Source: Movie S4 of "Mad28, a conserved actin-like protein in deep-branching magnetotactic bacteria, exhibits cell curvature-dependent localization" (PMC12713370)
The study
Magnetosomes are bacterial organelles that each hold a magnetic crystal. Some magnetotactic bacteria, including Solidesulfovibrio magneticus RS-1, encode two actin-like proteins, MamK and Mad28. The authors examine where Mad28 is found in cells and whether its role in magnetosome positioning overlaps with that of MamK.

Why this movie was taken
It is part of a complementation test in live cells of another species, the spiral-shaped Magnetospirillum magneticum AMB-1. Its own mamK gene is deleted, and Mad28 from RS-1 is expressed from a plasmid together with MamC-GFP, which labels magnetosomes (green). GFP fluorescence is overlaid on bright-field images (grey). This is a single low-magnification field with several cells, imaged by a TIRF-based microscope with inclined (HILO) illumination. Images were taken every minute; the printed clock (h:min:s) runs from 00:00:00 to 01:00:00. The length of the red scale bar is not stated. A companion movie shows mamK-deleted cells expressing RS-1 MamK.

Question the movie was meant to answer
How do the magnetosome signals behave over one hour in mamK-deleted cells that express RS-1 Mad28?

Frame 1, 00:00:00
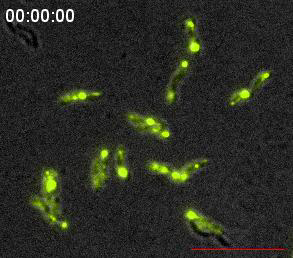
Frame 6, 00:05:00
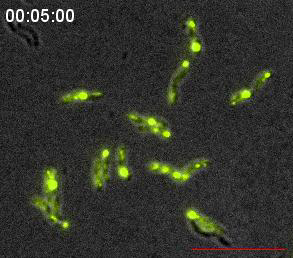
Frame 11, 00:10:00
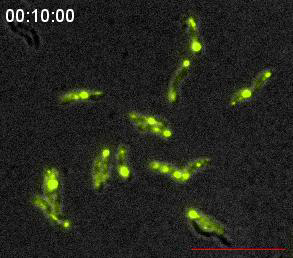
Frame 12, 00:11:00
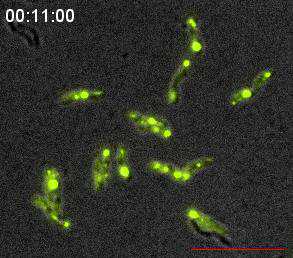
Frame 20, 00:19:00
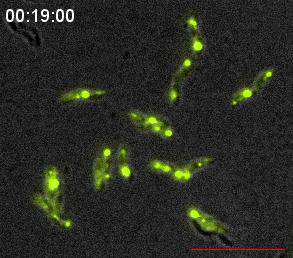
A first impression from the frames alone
Some dim MamC-GFP spots stay at one site all hour while similarly dim spots in other cells roam. In three cells a small satellite spot keeps nearly the same place relative to a much brighter focus in almost every sampled frame. Small spots in the cell nearest the scale bar and in the outer arm of the bent pair appear at changing places. If cluster size alone set mobility, dim spots should behave alike. The contrast suggests that something local holds the satellites: a Mad28 tether present in only some cells, a magnetosome chain link or magnetic attraction to the large cluster, or a narrow cell end. That magnetite-bearing organelles attract each other is established; which of these acts here is a guess. A cell-to-cell difference in Mad28 level would give exactly this mixture, and averaging over cells would hide it.

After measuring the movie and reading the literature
Some small magnetosome spots stay put, others roam
In bacteria lacking their usual magnetosome anchor, some small magnetosome spots stay in one place for an hour while others of overlapping brightness wander, often inside the same cell, a kind of mixture the authors also record without the added protein Mad28.

Magnetospirillum without MamK loses the anchor that keeps its magnetosomes in place. The first reader saw small MamC-GFP spots that stayed put in three cells and roamed in two others, and suggested that cells differ in Mad28. The decisive test, raw tracking in uncomplemented cells, cannot be run here: that movie is not supplied and the images are compressed and saturated.

The fixed spots are real. All 3 of 3 satellites are found in 61 of 61 frames, with scatter of 0.1-0.6 pixel relative to their own bright cluster, and a wider search gate does not change this. One of the two roaming cases is real: in the cell by the scale bar 68% of detections lie off any persistent site. The other is wrong: the bent pair's outer arm holds a spot at one site all hour, with a second spot coming and going in 25 frames.

The contrast between cells mostly fails. In 2 of 3 satellite cells, changing spots accompany the fixed one; the right cell shows no clear mixture, which goes against this reading. The paper's control points the same way: 'moving foci and static chain' is about 86% of uncomplemented cells and about 70% with Mad28 (by eye), and Fig S5A shows steady bands without Mad28. That class is not split by spot size, so it does not settle whether dim fixed satellites occur without Mad28. Mad28 does raise static-only cells from about 1% to 9%.

Does size explain it? The 2017 study from the same laboratory reports that small foci move and large ones stay or move slowly, with D of 0.02-0.1 um2/min. The satellites' apparent value is 26-77 times below its slowest focus. Simulation shows that such foci would hold one site for an hour only in a space of about 0.2-0.4 um. So these spots are bound or caged; which one is untested. Roaming spots as bright as the satellites exist, but typical roaming spots are dimmer, higher contrast goes with less scatter (-0.46), and only 6 of 12 dim persistent sites are as still. One roaming spot settles as it brightens, as already published. Size therefore plays a part.

The cause is open: MamK-like filaments, which probably persist in this deletion, membrane attachment, local Mad28 or a narrow tip.

Verdict: fixed and roaming small spots are confirmed, the between-cell contrast is not, and the mixture is in the source paper. The stillness of a few dim satellites is what remains new, in one field.

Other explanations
1. Cell-to-cell difference in Mad28 level (first reader). For: Mad28 forms filaments in AMB-1 (Fig 4B); static-only cells rise from about 1% to 9%; the right cell is nearly all fixed and the scale-bar cell nearly all roaming outside its cluster. Against: mixture within 2 of 3 named satellite cells and without Mad28. Level per cell untested. About 0.1.
2. Local Mad28 tether on some foci within a cell. Untested; one possible form of the best explanation, about 0.15 of the total and included in it.
3. Size alone. For: published negative correlation; a roaming spot in the left slender body settles as it brightens (y SD 3.5 to 0.6 px, DoG 53 to 72); contrast correlates with lower scatter here (-0.46). Against: roaming spots as bright as the satellites exist; apparent D is 26-77 times below the slowest published focus (a check against); raw peak shows no correlation. About 0.12.
4. Narrow tip or small cage with no specific link. For: the right satellite is at a tip; simulation shows a 0.2-um cage is enough. Against: the solitary-left and bent-arm spots have other spots passing beyond them. About 0.15 for some spots, overlapping with the best explanation.
5. Magnetic attraction to the cluster. Against (inference only): the gap stays at about 0.9-1.7 um, while attraction should close it. About 0.03.
6. GFP aggregates or pole signal, not magnetosomes. Untested. About 0.1.
7. Drift or processing artefact: excluded for the fixed against roaming difference, as both occur in the same frames.

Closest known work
Nearest: PMC5550748 (opened), Taoka 2017. Same: mamK-deleted AMB-1, MamC-GFP, HILO, 1-min frames; mixed mobility; a focus slowing as it brightens. Differs: no Mad28; states that small foci move while large bright ones hold position or move slowly; D 0.02-0.1 um2/min (33 foci, 10 cells). Its ATPase-defective MamK cells have static and moving magnetosomes in one cell. Left as new: dim foci that hold one site for an hour (3 of 3 named, plus the bent-arm spot).
PMC12713370 (source, opened): scores the mixed class per cell.
PMC2818848 (opened): mamK-like transcribed in mamK-deleted AMB-1, filaments there 'probably MamK-like polymers'; a possible holder, no live magnetosome tracking in the passages read.
PMC9512821 (opened): McaA/McaB position chains in AMB-1; no mamK-deleted tracking in the passages read.
PMC10653835 (opened): Mad28 orthologues partly restore chains in another species, by electron microscopy.
PMC3307741, PMC5760029 (search results only): simulations of magnetic chain assembly.

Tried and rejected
Contrast between cells: rejected for 2 of 3 satellite cells. Bent outer arm as a roaming case: rejected. Drift as the source of motion: rejected. Tracker gate as the cause of apparent fixity: wider gate leaves the three satellites at 61/61, but the slender-right top spot, which looked fixed at 2 px, rises from 0.32 to 0.83 px scatter, so it is not claimed as fixed. Free diffusion at published D as the cause of fixity: rejected unless the space is about 0.2-0.4 um. Detection noise as the source of roaming: in S3 40 of 603 detections were off site, 35 beside one saturated cluster. A low threshold (DoG >6) marked noise and edges as sites and was not used alone. Linking roaming spots into tracks: not attempted, so no D is given for them.

